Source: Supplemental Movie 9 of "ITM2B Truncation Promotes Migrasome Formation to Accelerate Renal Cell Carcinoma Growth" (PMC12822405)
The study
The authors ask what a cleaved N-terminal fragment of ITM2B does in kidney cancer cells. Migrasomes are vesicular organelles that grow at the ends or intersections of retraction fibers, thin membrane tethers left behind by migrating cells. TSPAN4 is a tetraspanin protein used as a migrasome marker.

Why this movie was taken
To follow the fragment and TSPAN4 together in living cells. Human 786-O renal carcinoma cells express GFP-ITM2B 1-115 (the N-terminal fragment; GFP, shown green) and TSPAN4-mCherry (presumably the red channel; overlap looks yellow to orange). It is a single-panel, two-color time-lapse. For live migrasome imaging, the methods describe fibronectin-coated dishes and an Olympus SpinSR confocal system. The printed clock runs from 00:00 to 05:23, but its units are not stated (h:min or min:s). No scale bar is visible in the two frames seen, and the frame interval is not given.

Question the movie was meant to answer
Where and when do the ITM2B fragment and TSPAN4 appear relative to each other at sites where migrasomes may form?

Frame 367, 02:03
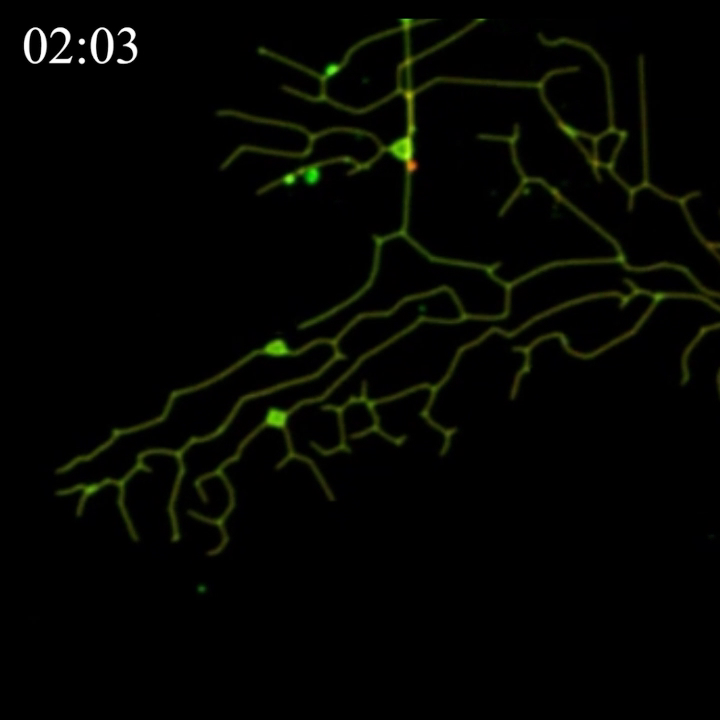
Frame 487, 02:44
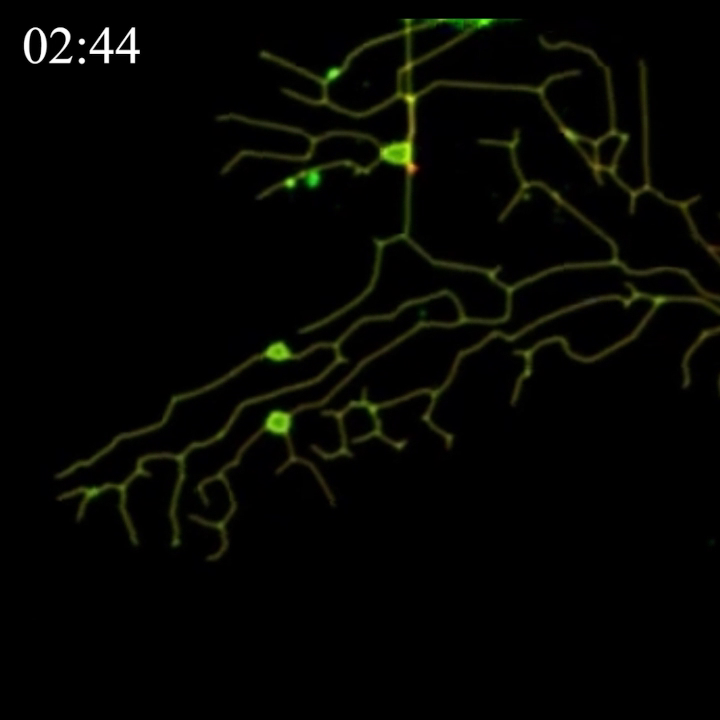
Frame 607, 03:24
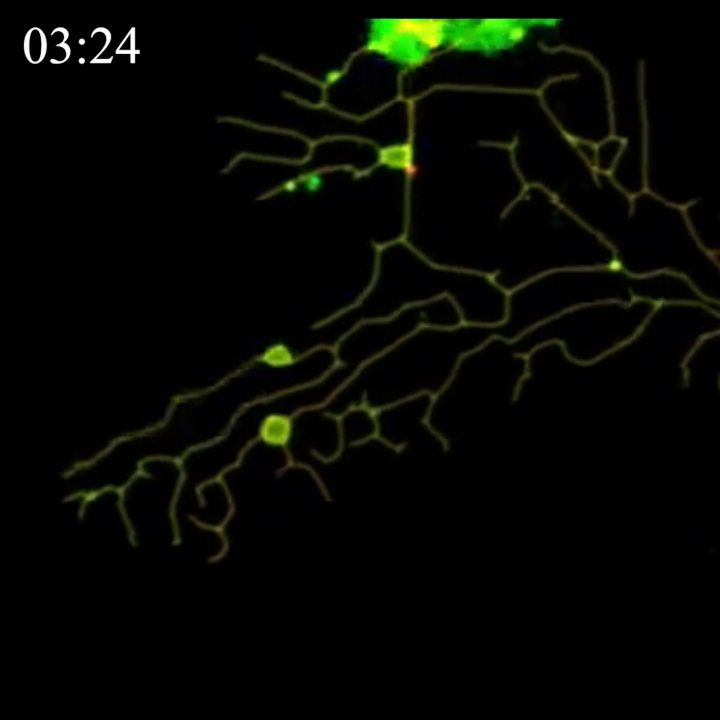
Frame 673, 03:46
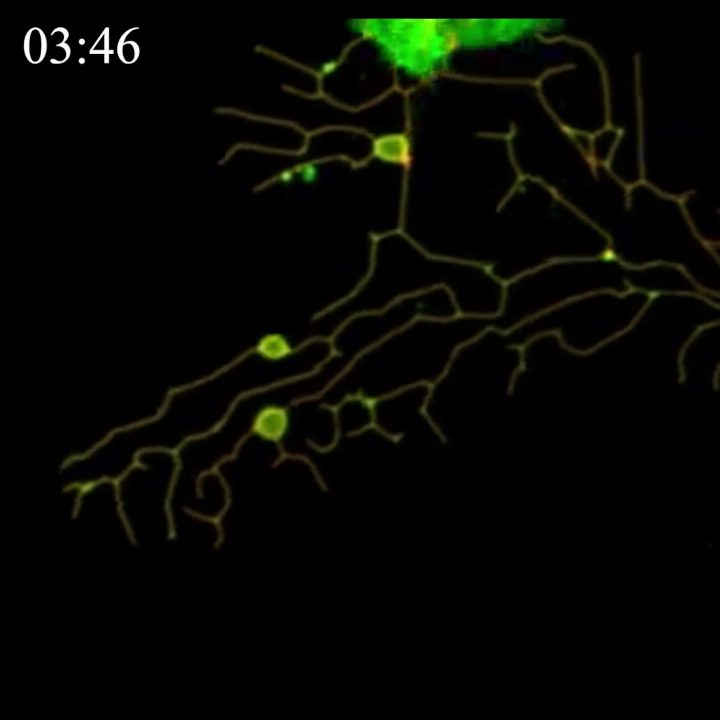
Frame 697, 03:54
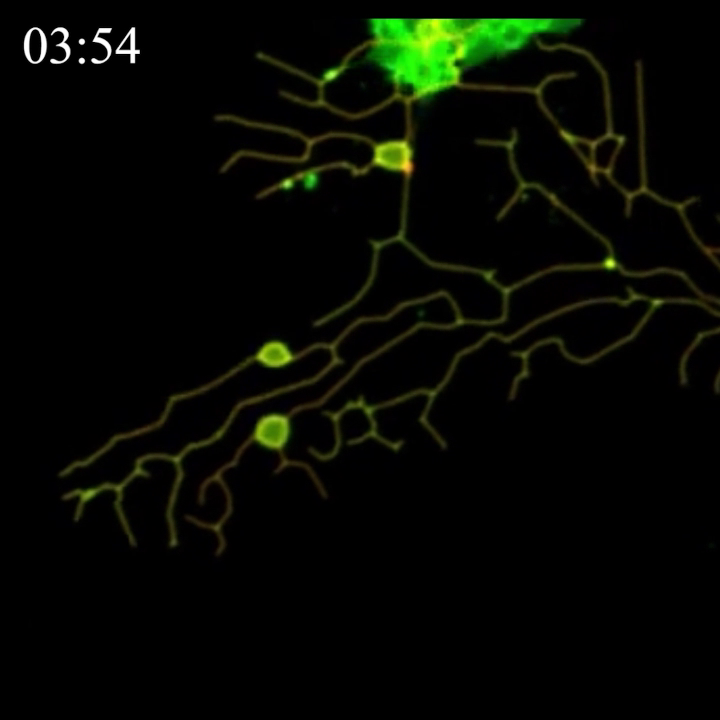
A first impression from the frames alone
Fragment signal fills the bodies more than TSPAN4 does, so part of it may be soluble cleavage product. Seen: TSPAN4 marks the rims more sharply, while the fragment channel is more evenly distributed. Established: ITM2B can be shed by ADAM10 and its remaining N-terminal part cleaved by SPPL2 proteases, releasing an intracellular domain. Inference: GFP on such a domain could act as a volume signal inside a cytoplasm-filled swelling, making fragment appear to lead TSPAN4 simply because the node swelled. Internal vesicles or blur could also explain the filling; the dim center means the fill is not purely volume-like.

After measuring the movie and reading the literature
Fragment looks less hollow; soluble origin untested
In three of three growing migrasomes in one movie the ITM2B fragment looks less hollow than the membrane marker TSPAN4, but both mark the rim, and whether any of the extra central signal is a soluble cleavage product cannot be decided from these images.

Migrasomes are bodies that swell on fibres left by migrating cells. The first reader saw the ITM2B fragment filling them more than TSPAN4 and suggested that some of it is a soluble cleavage product. The tests that would decide this (uncropped GFP blot, SPPL2 loss, a cleavage-resistant fragment, z-stacks) are not available. The origin of the extra signal is untested.

What is seen: GFP is less hollow than TSPAN4 in three of three bodies and 90 of 90 body-frames of one movie. Late centre/rim values are 0.64-0.83 for GFP and 0.46-0.74 for TSPAN4. Both have a rim. Video colour compression can imitate such a gap, but measured colour blur is milder, and a nearly blur-proof integrated ratio agrees in 13 of 13 late frames for each of two usable bodies. In the long-fibre body that margin is only 0.02-0.12, and fibre stubs inflate it. Figure 4B's separate panels show the same pattern, while one body in Figure S2A looks opposite. Display scaling remains a real rival.

Is the extra green soluble? Dominant soluble filling is unlikely: the fragment is rim-marked in three of three bodies here and in two of two in Movie 10, where caspase-7-mCherry fills the inside (red near its display ceiling). A minority is not excluded. In one fitted body, roughly 25-38% of the GFP fill term exceeds what TSPAN4 shows, with the blur setting at its limit. In that body total GFP rose 2.8-fold as area rose 3.2-fold, and centre GFP relative to fibres halved. I do not treat this as proof of membrane binding, because a thin optical section can give area-like growth for a soluble protein, and early values include rim blur.

Other movies are mixed. The fragment is fuller than SMS2 in four of five frames of one body in Movie 6. In Movie 8 one of two bodies is clearly hollow; in Movie 3 only two of five are at the end.

My preferred inference, about 50%, is fragment-rich membrane inside or above and below the section. The paper reports fragment vesicles that reach fibre intersections, but none is resolved inside these bodies. Late TSPAN4 recruitment is known. SPPL2a/b cleavage of Bri2 is known, and the GFP blot is cropped near 40 kDa.

Verdict: the modest observation is confirmed in this movie and visible in Figure 4B; its soluble interpretation cannot be decided. Whether GFP leads TSPAN4 was not tested. Several supplementary figures stayed unopened because the call budget was spent.

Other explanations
1. Minor soluble SPPL2 product, about 12%. For: SPPL2a/b acts on Bri2 after ADAM10; Gly60, needed for that cleavage, lies inside 1-115; 25-38% excess in the fill fit leaves room. Against: hollow GFP in Movie 10 (2 of 2) and one Movie 8 body, but these do not exclude a minority share. GFP blot cropped at about 40 kDa is uninformative for a smaller band.
2. Soluble product dominates, about 2%. Against: GFP rim in 3 of 3 Movie 9 bodies and 2 of 2 Movie 10 bodies, with a solid-fill comparator in Movie 10.
3. Display or codec explains most of the gap, about 25%. For: simulation can mimic it; no raw data; gamma and black level unknown; long-fibre gap 0.02-0.12 by the blur-resistant test. Against: measured colour blur is milder; integrated test positive in 2 of 2 usable bodies; separate Fig 4B panels show red rings and fuller green, though with their own scaling from the same imaging. Fibres having R/G near 1 while centres have about 0.6 argues against one tone curve, but blur inflates fibre R/G.
4. Blur of top and bottom membrane alone: both colours are affected, red at least as much, so it needs unequal protein distribution. Remainder (about 11%): other causes, including chromatic focal offset, which was not measured.
5. Bleed-through of GFP into red would reduce the gap, not create it.

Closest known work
Nearest: PMC12822405 (source, opened); Fig 4B already displays the pattern. What is left as new is only the measurement of the rim/centre difference, in three bodies.
PMC9950420 (opened, passages): swellings form first with little TSPAN4, which is recruited later; same late TSPAN4, but a lipid dye and no ITM2B.
PMC10509304 (opened, passages): SPPL2a/b and substrates associate with tetraspanins; cites Martin 2008 for Bri2 cleavage by ADAM10 and SPPL2a/b; migrasomes not discussed in the passages read.
PMC4457840 and PMC10397319: search abstracts only, not opened.
None of five searches returned a soluble ITM2B domain in migrasomes; this is a limited search.

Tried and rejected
Full codec explanation: weakened by Cb width, residual blue and integrated red/green, not eliminated. Area versus volume scaling of GFP: kept as a measurement but withdrawn as proof of membrane location, because a confocal section can give the same scaling for a soluble protein. Bleaching: opposed in 1 body, since nearby fibre GFP did not fall (59 to 70). Rim red/green: not used because of rim colour blur. Upper-body integrated ratio: contaminated. Small or early bodies: near blur size.
Went against my reading: Movie 6 tied in 1 of 5 frames; Movie 3 filled in 3 of 5 bodies; Movie 8 second body only mildly hollow; late long-fibre gap almost absent; one Fig S2A body looks opposite; raw lower centre nearly steady after 607. Whether GFP leads TSPAN4 was not tested here; in the lower body at frame 221 red centre was already 2.45 times fibre (GFP 3.12), which cautions against a large lead.

